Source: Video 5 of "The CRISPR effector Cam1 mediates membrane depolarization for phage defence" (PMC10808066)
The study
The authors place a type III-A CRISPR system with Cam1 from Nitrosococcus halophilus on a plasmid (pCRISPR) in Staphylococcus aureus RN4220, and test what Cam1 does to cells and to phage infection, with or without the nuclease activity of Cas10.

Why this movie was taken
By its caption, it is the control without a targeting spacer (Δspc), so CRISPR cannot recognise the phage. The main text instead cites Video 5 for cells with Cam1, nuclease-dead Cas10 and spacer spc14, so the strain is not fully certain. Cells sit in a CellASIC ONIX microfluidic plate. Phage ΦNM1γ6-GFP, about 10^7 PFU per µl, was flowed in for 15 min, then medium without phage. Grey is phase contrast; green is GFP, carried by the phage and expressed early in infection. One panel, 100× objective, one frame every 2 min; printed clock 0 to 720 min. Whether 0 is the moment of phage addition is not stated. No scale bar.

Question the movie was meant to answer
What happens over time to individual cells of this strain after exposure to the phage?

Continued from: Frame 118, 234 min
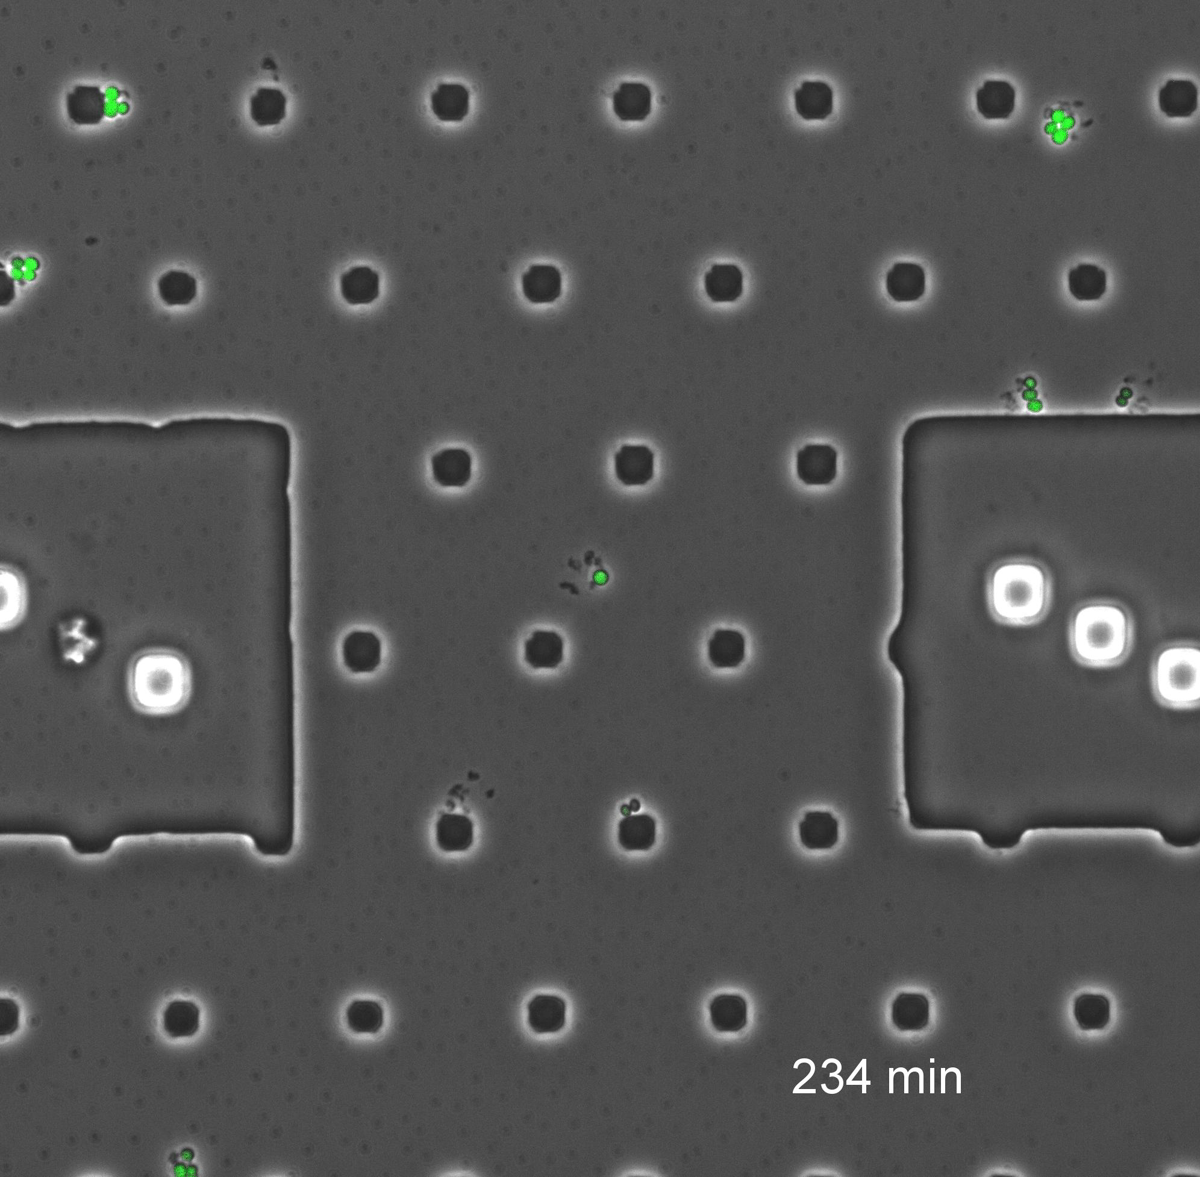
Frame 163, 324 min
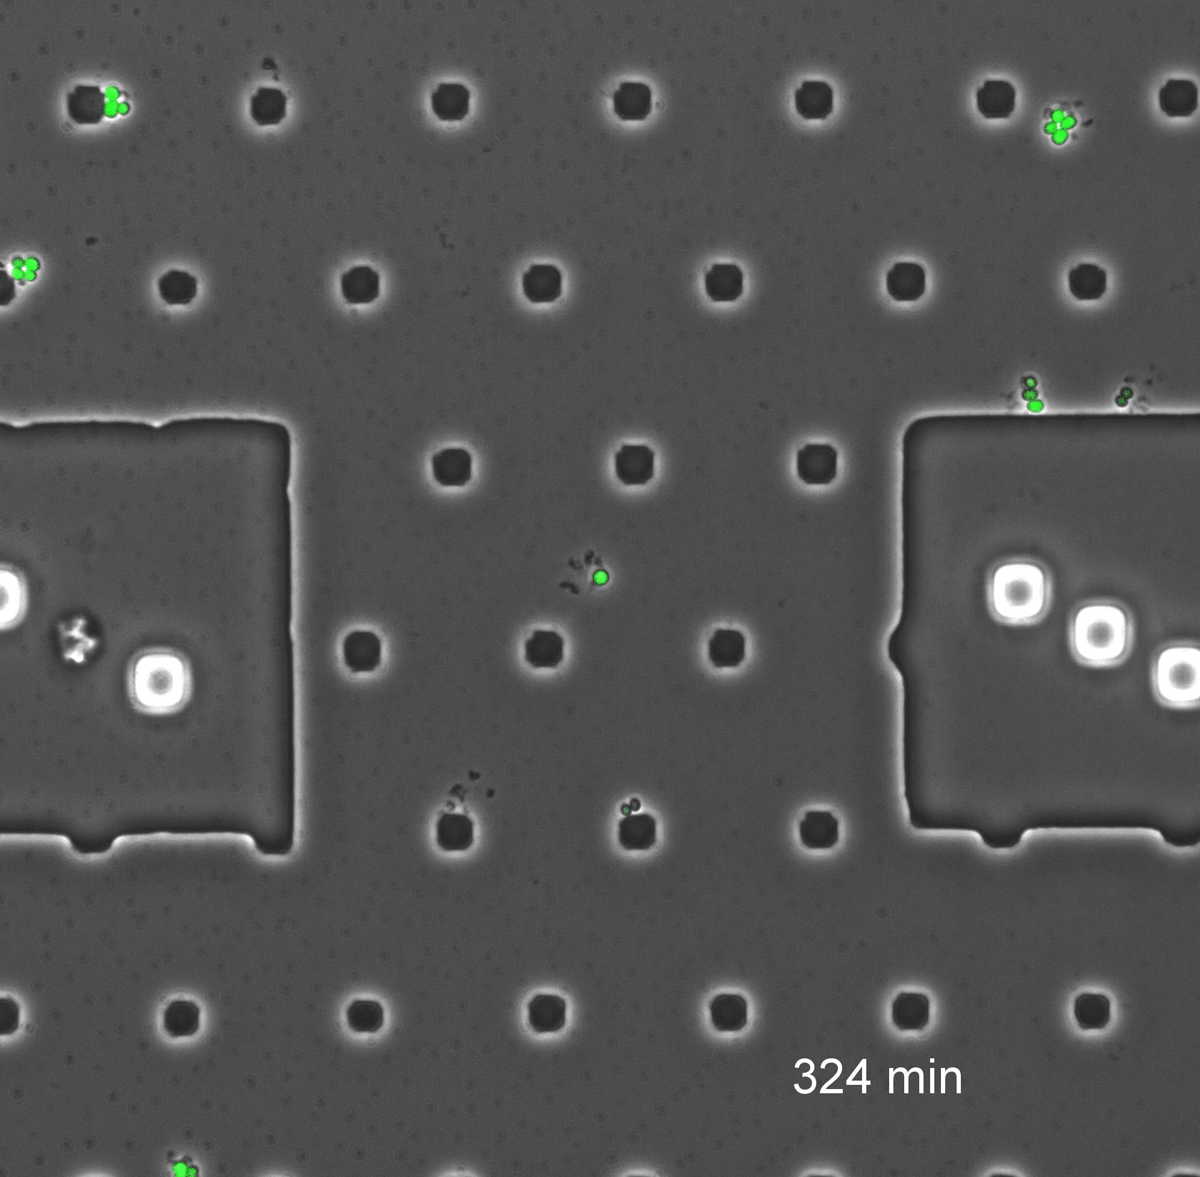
The infected survivors have settled into a near-stalemate, with no clear division and only one burst in 90 min. The upper-left, left-edge, top-right and left wall groups keep their fluorescent cocci, as does the lone open-field cell. Several become modestly brighter, the lone coccus by about 40%. Ongoing translation could explain this, so they are probably not completely shut down. The right-hand wall pair and the fluorescent lower-post coccus stay dim.

The exception is at the bottom-left edge, where one bright coccus loses its GFP between 310 and 312 min and leaves only faint, collapsed remnants, while the brighter cells beside it keep theirs. This fits envelope rupture, after that coccus had slowly brightened for more than an hour.

Some survivors have held GFP for well over three hours, whereas the first lysing cells burst within about 40 min, so late infection alone no longer explains them. Phage development may have stalled in poorly active hosts before holin and endolysin could act. Cam1-driven arrest in incompletely protected cells would look similar, leaving the strain unresolved.

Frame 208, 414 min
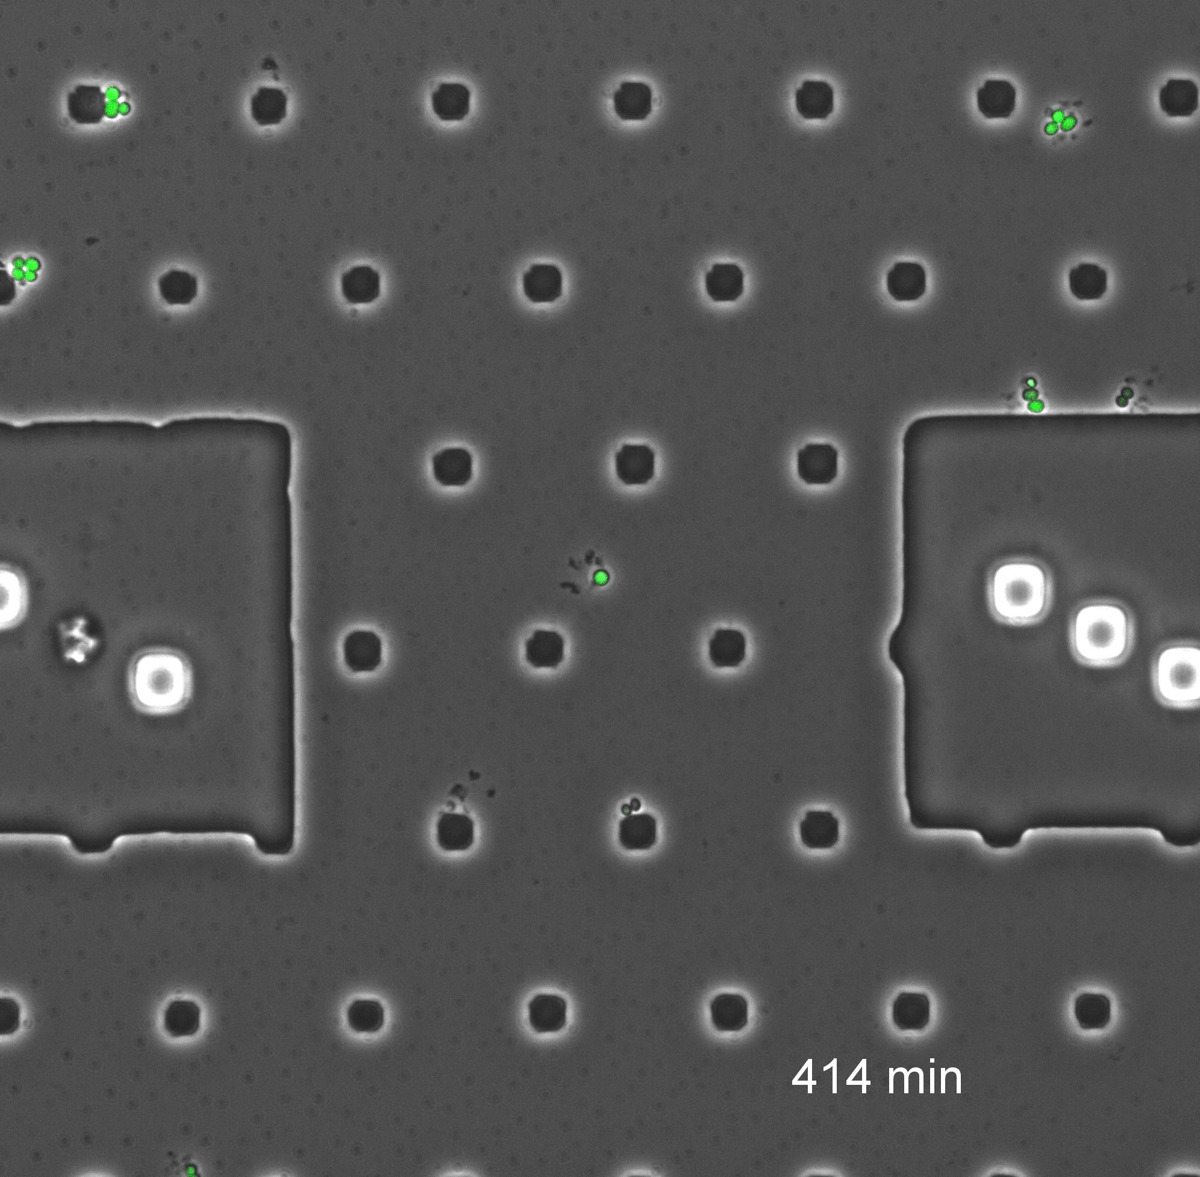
Phage infection still kills an occasional survivor, so the stalemate is not permanent, but most infected cells remain arrested. At the bottom-left edge, a very bright coccus loses all its GFP between 324 and 326 min and leaves dark remnants beside a dimmer neighbour that survives. The top-right group loses one bright coccus between 340 and 342 min: a non-fluorescent body remains, fading to a faint shell by about 350 min, while its touching neighbours keep their GFP. Both sudden, single-cell losses fit delayed lysis, about four hours after phage expression began in these groups. GFP again escapes before the shell falls apart.

Other cells change without bursting. The top left-wall coccus develops a bright centre with a dark rim from about 334 min, perhaps from altered cytoplasmic density. After about 390 min, GFP fades gently in all surviving groups together, including the dim right-hand wall pair. A shared fade fits bleaching without replacement by new synthesis, although a change in illumination cannot be excluded.

The upper-left and left-edge groups and the open-field coccus stay fluorescent without visible division. Poor host metabolism or partial Cam1 protection could still explain this arrest.

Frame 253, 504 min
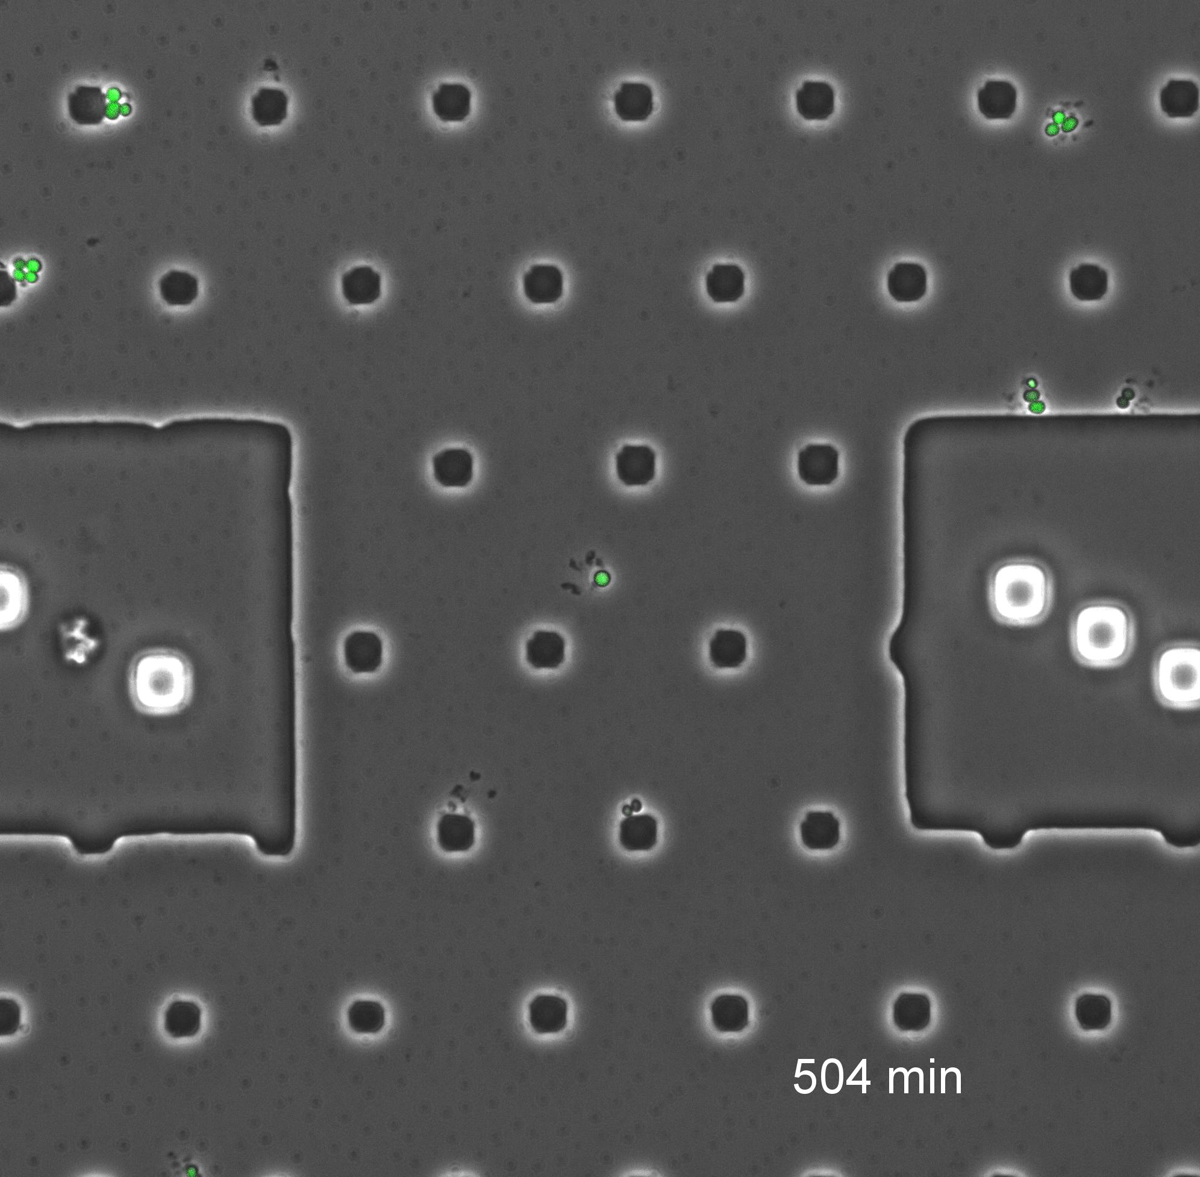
None of the infected survivors divides or lyses over these 90 min. The fluorescent cocci in the upper-left, left-edge, top-right and left wall groups and the lone open-field cell all keep their places and bodies. The weakly fluorescent lower-post coccus fades almost to nothing but stays intact, the right-hand wall pair stays very dim, and the top left-wall coccus keeps its bright centre and dark rim.

GFP declines by roughly 15 to 25% in every surviving group at a similar pace. A shared, gradual decline is unlike lysis. It fits slow bleaching or turnover of GFP that is no longer being replaced, although weaker illumination would look the same. These cocci could therefore be dormant or even dead with sealed envelopes, so "arrested" should not be read as "viable". The absence of further lysis suggests that phage development has stalled, probably before enough holin and endolysin accumulate. Exhausted host metabolism or Cam1-driven depolarisation could both do this. No lineage resumes growth, so the frames show no evidence that any cell has cleared the phage and recovered.

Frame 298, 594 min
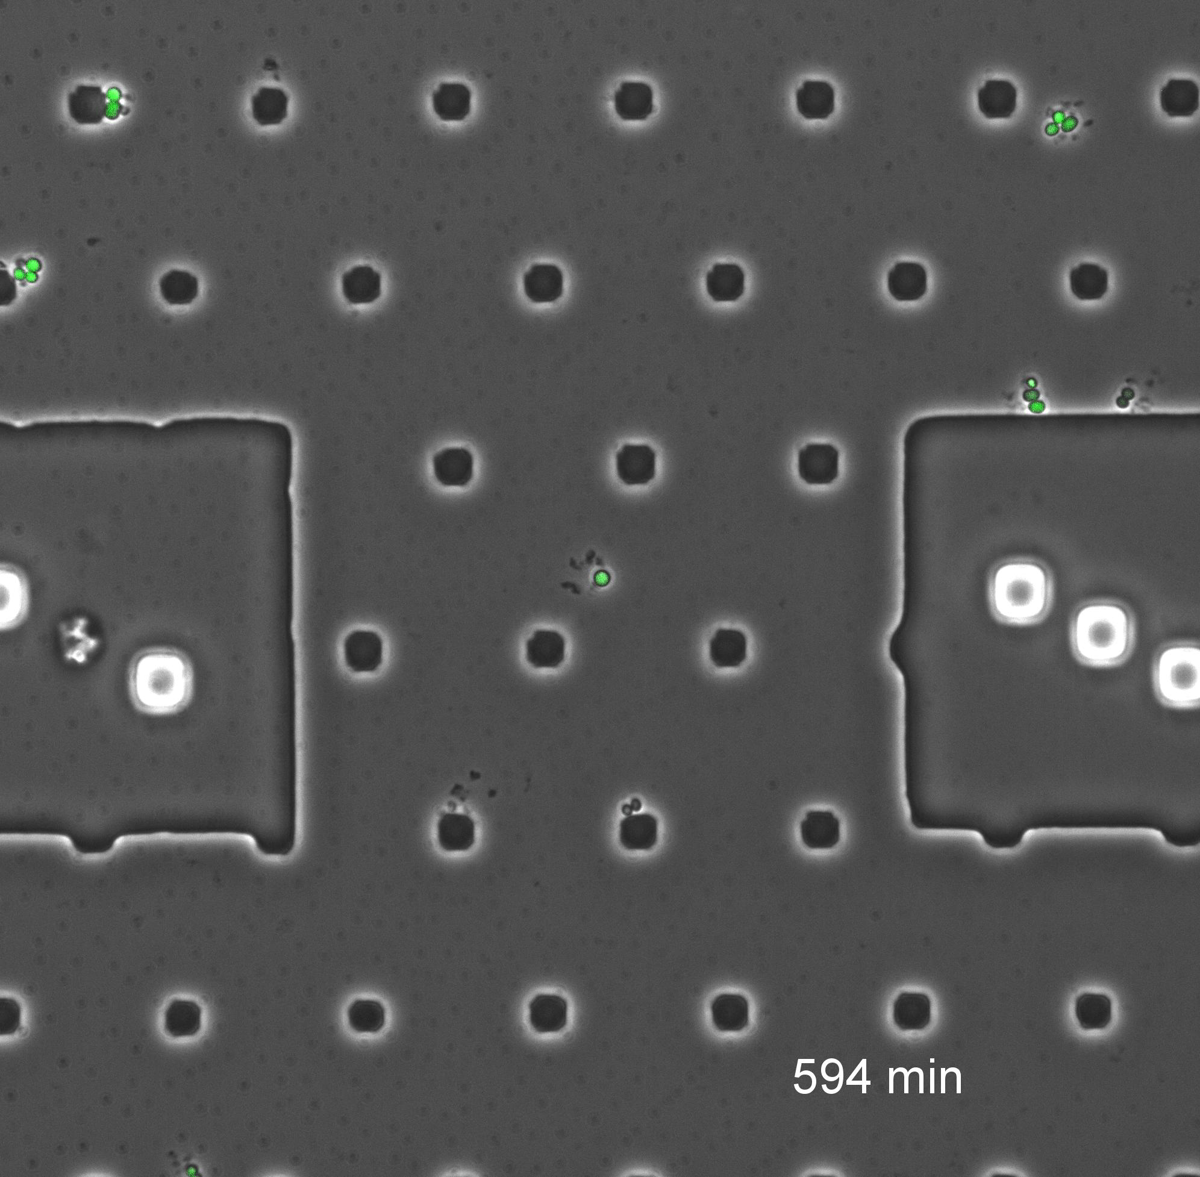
Infected cells still lose their envelopes occasionally, so the stalemate is fragile. In the upper-left group, one GFP-bearing coccus goes dark between 518 and 520 min and leaves a shrunken, dark remnant, while the two brighter cells beside it are unaffected. In the left-edge group, the dimmest of four fluorescent cocci loses its signal between 572 and 574 min. Both losses come long after these groups first expressed phage genes, about six and a half and eight hours respectively.

Loss of GFP from single cells within one frame, with touching neighbours unchanged, fits rupture better than bleaching. Lysis proteins may have reached a working level very slowly. Alternatively, cells already dead or de-energised may be failing through their own autolysins, because GFP alone cannot show which enzyme breached the wall. The stall suggested at 504 min was therefore not permanent in every cell.

The top-right and left wall groups and the open-field coccus did not visibly change, and no lineage resumes division. The survivors are slowly dwindling without recovering, whichever strain this is.

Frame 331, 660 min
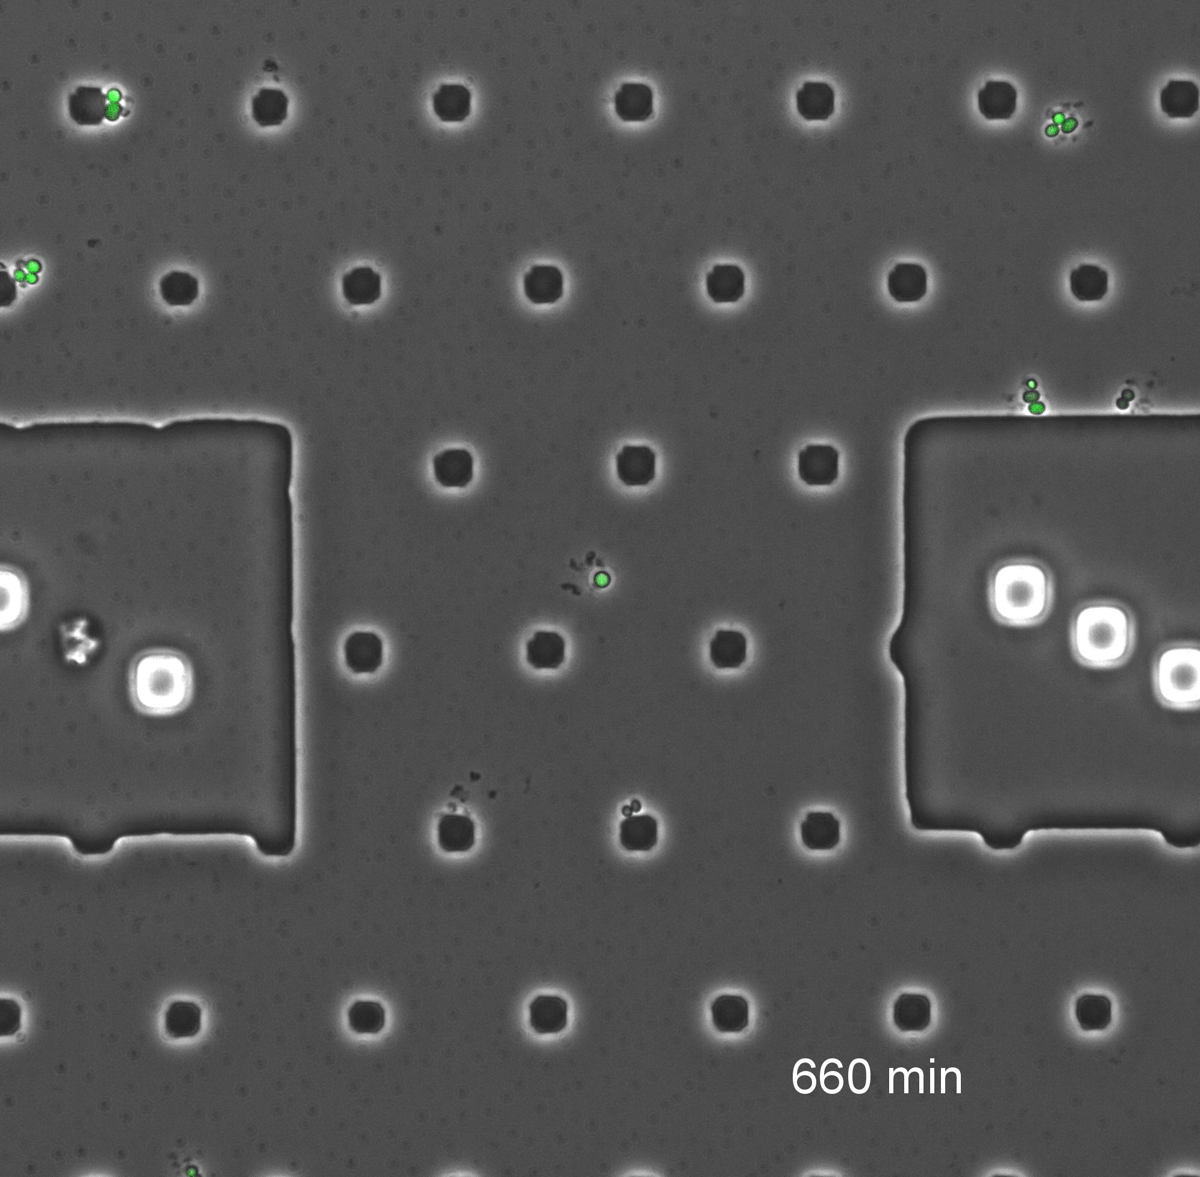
No infected survivor is lost over these 66 min. The two bright upper-left cocci, the three at the left edge and in the top-right group, the left wall trio and the lone open-field cell all keep their positions and their GFP, apart from a shared, gentle fade. The lower-post cocci and right-hand wall pair also persist as dark or nearly dark bodies. Late losses are therefore sporadic, and the "slowly dwindling" described at 594 min is not a steady decline.

More than nine and a half hours after phage expression first appeared, even a few viable cells free of phage should have divided several times in fresh medium, yet no lineage grows. These cocci are probably deeply arrested or already dead behind sealed envelopes, still holding GFP made earlier. Stalled infection in exhausted hosts and Cam1-driven loss of membrane potential would still look alike; a membrane-potential dye or regrowth test would be needed to separate arrest from death.

